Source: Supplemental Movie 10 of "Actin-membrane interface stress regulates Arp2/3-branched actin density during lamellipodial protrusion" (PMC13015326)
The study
The authors use cultured mouse fibroblasts with endogenously tagged Arp2/3 complex, which builds branched actin, to test how adhesion, cell shape and mechanical conditions affect branched actin at the cell edge.

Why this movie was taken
It is the drug-treated example, paired with a DMSO control movie. Cells sit on glass coated with poly-L-lysine, which holds them by charge rather than through integrins, and make no fibronectin of their own. At 10:00, 50 µM para-amino-blebbistatin, an inhibitor of non-muscle myosin II, is added. Live confocal imaging, one merged panel. Markers: Arpc2-mScarlet (Arp2/3 complex, endogenous tag) and GFP-Paxillin (adhesion protein, added by lentivirus). The colours are not stated; presumably magenta is Arpc2 and green is Paxillin. The clock reads min:s, from 00:00 to 58:30; distinct frames appear to be about 2 min 10 s apart, each repeated in the file. Scale bar 10 µm.

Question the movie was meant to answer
Do the cell's spread area and shape, and the distribution of Arp2/3, change after myosin II is inhibited on poly-L-lysine, and if so when and where?

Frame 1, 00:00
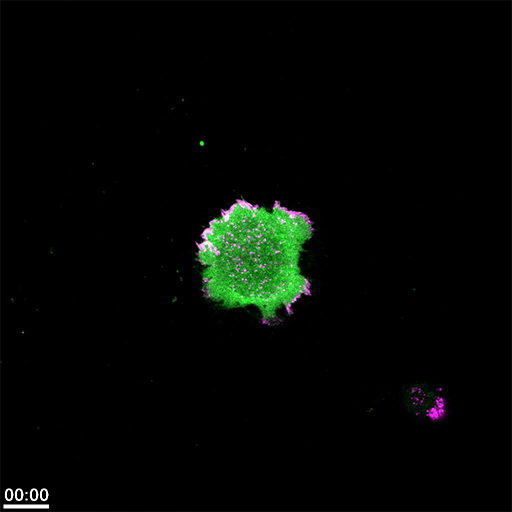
This fibroblast is held to the glass by charge on poly-L-lysine, so its edge is driven mainly by an internal balance. Arp2/3 nucleates branched actin that pushes the membrane outward, while myosin II contracts the actin network and pulls inward. On fibronectin, integrins would couple that contraction to the substrate through paxillin-containing adhesions. Here that coupling should be weak, so blocking myosin at 10:00 asks whether contractility is what restrains spreading and Arp2/3 at the edge.

Before drug, the cell is compact, about 26-29 µm across (roughly 520 µm²), and unpolarised. Assuming the presumed channel assignment, Paxillin is mostly diffuse, with no clear elongated focal adhesions. That fits scarce integrin ligand, but the coating alone may not explain it, because the DMSO-control cell on the same coating carries short Paxillin streaks at its edge. Arpc2 is already enriched at the margin but in separate arcs, capping short, ragged lobes and spikes, some probably ruffling or folding back. Between them, stretches of edge are smooth or indented and nearly free of Arpc2, and one narrow stalk carries Arpc2 at its tip. So branched actin can assemble without strong adhesion, but only locally. Contractile tension may hold the indented stretches back, which one frame cannot show. The Arpc2 puncta over the cell body are probably endocytic or vesicle-associated actin. A small neighbour, nearly lacking Paxillin signal, is barely spread, with one Arpc2-rich bulge at its side; it may be attaching late or unhealthy.

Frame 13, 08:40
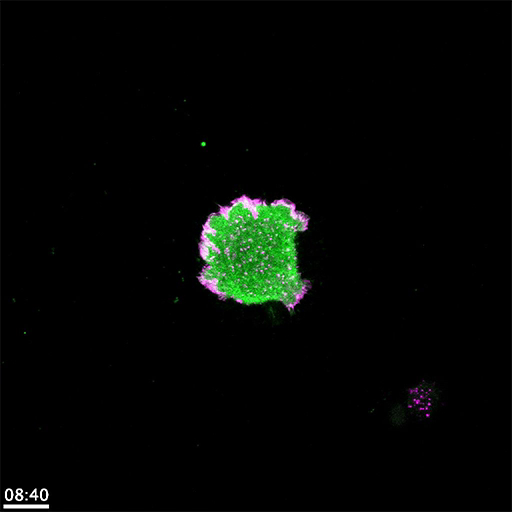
Still without drug, the cell redistributes its branched actin without spreading: its footprint stays about the same while Arpc2 fills in along one side. The separate Arpc2 caps there broaden into a wider, nearly continuous band, and a new Arpc2-rich lobe builds at the lower corner of that side, where signal was weak at the start. Arp2/3 is therefore nucleating actin actively, but with little net advance, probably because poor anchorage lets retrograde flow or ruffling absorb the growth.

The opposite edge remains concave and almost free of Arpc2 between two Arpc2-capped corners. That persistence fits a contractile actin bundle spanning the corners, though local lack of Arp2/3 activation would look similar. The narrow stalk loses its Arpc2 tip and thins to a faint remnant, while neighbouring spikes merge into one lobe. Paxillin still forms no clear elongated adhesions. Because marginal Arpc2 was already rising before 10:00, any later gain must be judged against this trend.

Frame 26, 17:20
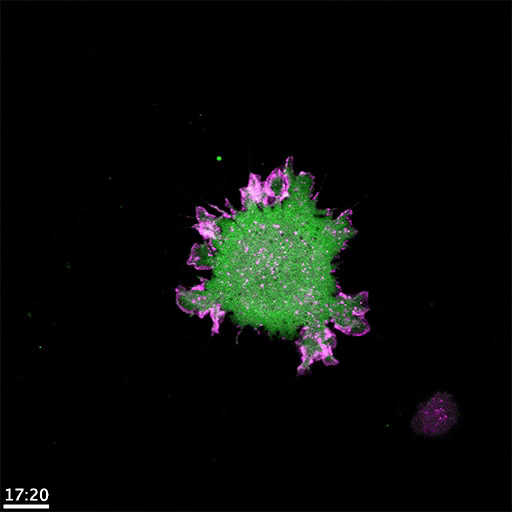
With myosin II inhibited from 10:00, the balance at the edge shifts toward protrusion almost at once. By 10:50 the outline is still compact, but it has already moved out 1-2 µm on all sides and area has risen from about 495 to 615 µm². By 13:00 separate lobes push out, and by 17:20 they reach roughly 8-10 µm, the span is about 48 µm and the area about 1,120 µm², while the body widens only modestly. Almost no edge withdraws between 10:50 and 15:10, so branched actin is probably still assembling while contraction no longer pulls lobes back.

Arpc2 breaks from a broad band into thin rims around the lobes, with dense patches and a ring that are probably ruffles or folds. The concave side flattens and gains small Arpc2 tufts, supporting the earlier idea of a contractile bundle there. The lower edge remains Arpc2-poor. Fine processes radiating outward could be filopodia or retraction fibres.

Diffuse Arpc2 over the body roughly doubles at 10:50, then declines; more soluble Arp2/3 or a changed optical section could explain it. Paxillin keeps its level in the body but thins toward the edge and forms no clear adhesions. The neighbour also spreads. The paired DMSO cell shows no such outgrowth, so a drug effect is likely, though medium addition or spreading already due could contribute.

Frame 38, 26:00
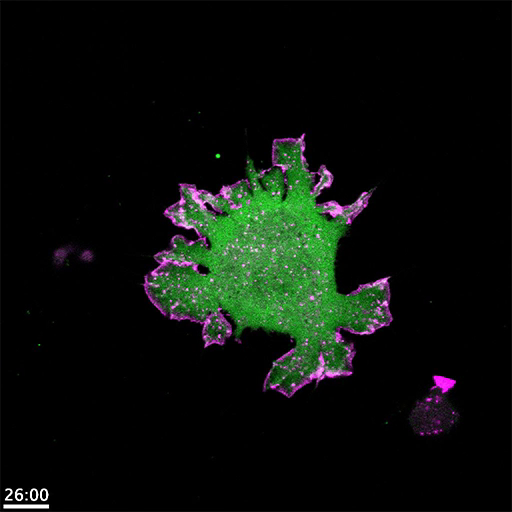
The cell keeps spreading as branched actin now drives broad, flat lamellipodia rather than ragged, ruffling lobes. Its overall span grows from about 48 to 59 µm and its area from about 1,120 to 1,690 µm² by extending and partly merging lobes, while the central body hardly widens. The dense Arpc2 patches at the top and left thin out, most clearly after 21:40, leaving narrow rims along advancing edges and puncta behind them. Arp2/3 is probably assembling actin close to the membrane, with less of the network swept inward or folded back, though flatter lobes also hold less out-of-focus signal.

The side that gained Arpc2 tufts loses them and becomes smooth and concave again despite the drug. This weakens my contractile-bundle reading: locally absent Arp2/3 activity, or passive tension between protrusions, could suffice. Paxillin fills the lobes without clear elongated adhesions.

The small neighbour also extends an intensely Arpc2-rich fan from 21:40, so it can protrude and my "unhealthy" suggestion looks less likely.

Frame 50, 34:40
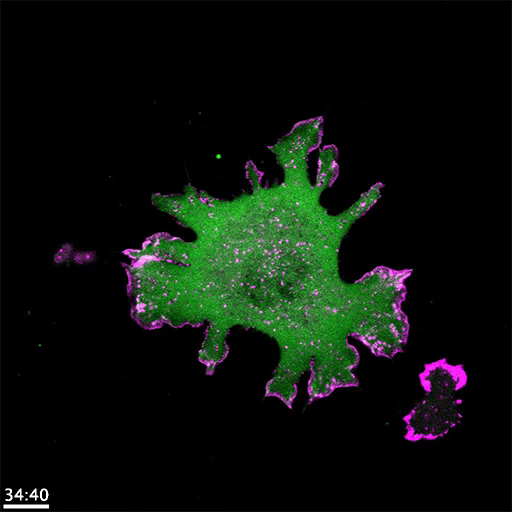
The cell continues to spread with myosin II inhibited, but Arp2/3-driven growth becomes concentrated in fewer lobes. Its span rises from about 59 to 66 µm, and the body now widens modestly too. Growth slows: area gains about 22% over this interval, to roughly 2,050 µm², as some edge now withdraws while other edge advances. The opposing left and right lobes broaden into fans that keep Arpc2 rims. A dense Arpc2 band crosses the right fan around 32:30 and breaks up by 34:40, probably a passing ruffle. Other lobes narrow into arms, with Arpc2 mainly at their tips or sparse.

Between protrusions, the edge smooths into Arpc2-poor arcs, probably shaped by membrane and residual cortical tension where Arp2/3 is inactive. The Arpc2-rich seam in the lower lobe opens into a cleft, so those lobes were abutting or overlapping, not fusing as I suggested.

A Paxillin-dim central zone emerges, consistent with the nucleus filling more of the optical section as the cell flattens; adhesions remain unclear. The neighbour widens its Arpc2 fan and builds a second arc opposite, suggesting a shared response to drug or ongoing spreading.

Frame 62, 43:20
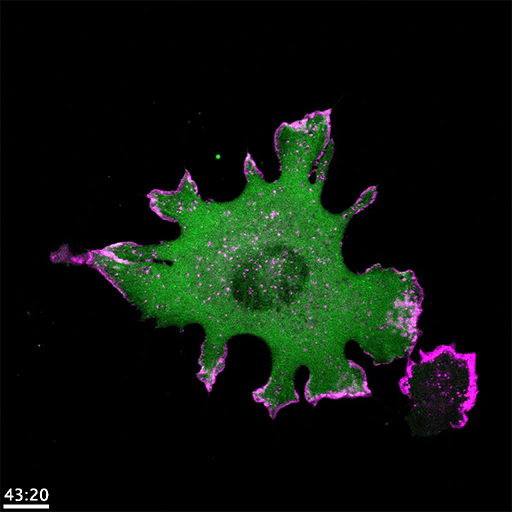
With myosin II still inhibited, the cell keeps lengthening, from about 66 to 77 µm, but it redistributes Arp2/3 more than it adds new lobes. The left fan loses its rounded lower edge and Arpc2 rim there, then narrows into a wedge whose tip advances about 7-8 µm to meet an Arpc2-positive, Paxillin-poor fragment. Loss of Arp2/3 activity, with membrane tension straightening the flank, could explain this without myosin contraction.

The right fan advances about 3 µm while dense Arpc2 patches repeatedly form behind its edge, clear to a thin rim by 41:10, then return by 43:20. These are probably ruffles or actin waves, so bright patches do not simply mark faster advance.

The neighbour loses its rear Arpc2 arc by about 41:10 and widens its front arc, apparently polarising despite the drug. Its arc begins to swing from the edge nearest the right fan toward the far side between 41:10 and 43:20, just as the two cells first appear to touch. In the larger cell, the Paxillin-dim zone sharpens, supporting a nucleus in a flattening cell; Paxillin still forms no clear elongated adhesions.

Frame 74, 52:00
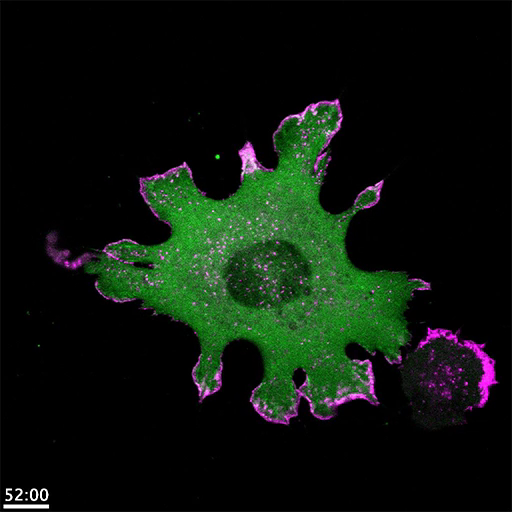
With myosin II still inhibited, Arp2/3 keeps reallocating protrusion. The long-axis span levels off near 77-79 µm as lobes advance in some places and withdraw in others, yet gains still exceed losses and spread area rises about 10%, to roughly 2,590 µm². In the right fan, the dense Arpc2 patch shifts to the upper corner by 45:30, diffuses and disappears by 49:50. Just below it, edge Arpc2 drops and the margin starts to withdraw from 45:30. Most of the rim then fades, and the front ends 3-4 µm back, leaving a ragged edge with small Arpc2-positive tips. Actin disassembly with membrane tension, or residual contractility, could drive this.

The neighbour's Arpc2 arc stays in contact with the fan at 45:30-47:40, then is lost on the facing side by 49:50 as its opposite front advances about 4 µm. This resembles contact inhibition of locomotion, though the fan's loss extends beyond the contact.

Elsewhere, the left wedge's tip loses its rim and pulls back about 2 µm from the fragment by 52:00, while its flank bulges out with a renewed Arpc2 rim, so the flank's earlier loss was reversible. The upper-left prongs fill into one blunt front, and two lower lobes touch, enclosing a gap. Paxillin remains diffuse around a larger nuclear zone, consistent with further flattening.

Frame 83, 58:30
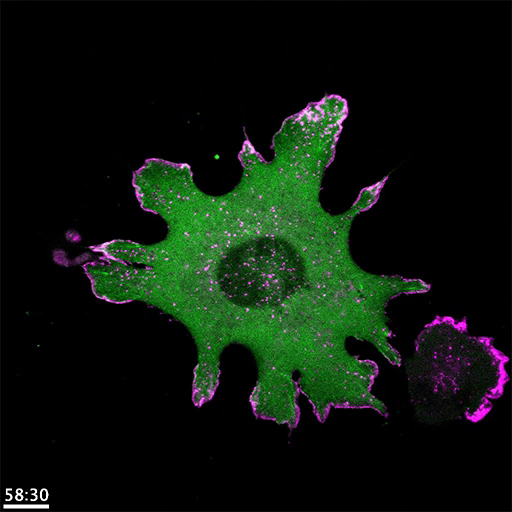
With myosin II still inhibited, the cell holds its overall span near 77 µm and its area grows only about 3%, to roughly 2,670 µm², while Arp2/3 keeps trading protrusion between lobes. The right fan's middle withdraws about another 4-5 µm, and its Arpc2-positive corners persist as two arms. Myosin-independent withdrawal through actin loss and membrane tension fits, but incomplete inhibition remains possible. Beside it, the lower lobe loses its dense Arpc2 band, last seen as a corner patch at 56:20, leaving a thin rim strung between pointed corners. The left and upper-left fronts advance about 1-3 µm, and the top lobe broadens as Arpc2 thickens behind its tip, probably ruffling.

The neighbour moves its front at least 2-3 µm away while most of its facing side stays Arpc2-free, strengthening the contact-inhibition reading. A few short Paxillin streaks in the right-hand and left arms could be small adhesions or folds.

Overall, the cell spread about fivefold in area and from roughly 28 to 77 µm in span, and Arp2/3 moved from broad patches to thin, shifting lobe rims. The paired DMSO cell stayed near 600-700 µm² when in focus, with a 35 µm span, which supports a drug effect; it was, however, already lobed and more spread at the start.

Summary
On poly-L-lysine this fibroblast has little integrin anchorage, so its edge reflects mainly Arp2/3-driven branched actin pushing out against contraction and membrane tension. Before drug (00:00-08:40) the cell stays compact, about 500 µm² and 28 µm across, while Arpc2 caps broaden into a band on one side without net spreading. After myosin II inhibition at 10:00, the whole outline has moved out 1-2 µm by 10:50, separate lobes emerge by 13:00, and the span reaches about 48 µm at 17:20. Ragged, ruffling lobes then flatten into lamellipodia with thin Arpc2 rims (21:40-34:40, about 66 µm). Span levels off near 77-79 µm from 43:20, but area keeps rising slowly to about 2,670 µm² as some lobes advance and others withdraw. The right fan loses most of its rim and collapses into two arms by 58:30. Smooth concave edges between lobes stay Arpc2-poor. Paxillin remains mostly diffuse, and a dim nuclear zone emerges, consistent with flattening. Probably, reduced contraction lets polymerisation extend the cell without large adhesions.

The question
Yes, in this cell: area, shape and Arp2/3 distribution all change after drug addition. Area is 495 µm² at 08:40, 616 at 10:50, 1,120 at 17:20, 2,050 at 34:40 and 2,670 at 58:30, about 5.4-fold, and the cell becomes flat and star-shaped. At first almost nothing retracts (10:50-15:10); withdrawal returns later as growth slows. Arpc2 moves from short caps and broad patches to thin rims on lobe fronts, largely absent from the concave edges between them. Mean Arpc2 signal at the edge falls by almost half, and the strongly labelled share of the perimeter drops from about 0.8 to 0.65, yet the edge is about five times longer, so total edge signal rises roughly threefold. It is spread over more edge rather than concentrated (display intensities, not corrected for bleaching or thickness).

The paired DMSO cell shows no sustained growth over 63 min (613 to 584 µm²), so the drug is the likely cause. Two limits remain. That control was already lobed, with Paxillin streaks, so it started from a different state. And an undrugged cell on poly-L-lysine in another movie of the study goes from a compact ragged edge to a thin-rimmed sheet on its own, about 2.4-fold in an hour, before shrinking back to near its starting area. Delayed spreading could therefore contribute here, though the speed at addition and the 5.4-fold gain exceed it.

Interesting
1. In Vero cells, myosin II inhibitors give many-armed stellate shapes with incurved edges without speeding the area gain [PMC6310885], and in REF52 fibroblasts blebbistatin turns lamellipodia into unattached ruffles [PMC3396643]. Here the lobes flatten and area jumps within a minute of addition. Contraction may limit spreading more when charge, not integrin, holds the cell (moderate; one cell). Test by adding drug at matched spreading stages on poly-L-lysine and fibronectin, with washout.

2. The neighbour, nearly lacking GFP-Paxillin signal, also spreads after drug, touches the larger cell by 43:20, then loses Arpc2 on most of the facing side by 49:50 and advances away. Added Paxillin may be unnecessary for spreading (moderate; one cell), and contact may polarise Arp2/3 without full myosin activity (low to moderate; its arc was swinging away as contact began). Test isolated and colliding untransduced cells with Rac reporters.

3. In the right fan, edge Arpc2 falls as the middle begins to withdraw at 45:30, most of the rim is gone by 49:50, and withdrawal reaches about 8 µm by 58:30. Actin loss plus membrane tension could retract a lobe without myosin (moderate for the sequence, low for the mechanism). Concave edges elsewhere also stay Arpc2-poor, so curvature or tension may gate Arp2/3, or follow from it. Test with local Rac inactivation, membrane-tension measurements and phospho-myosin light chain staining.

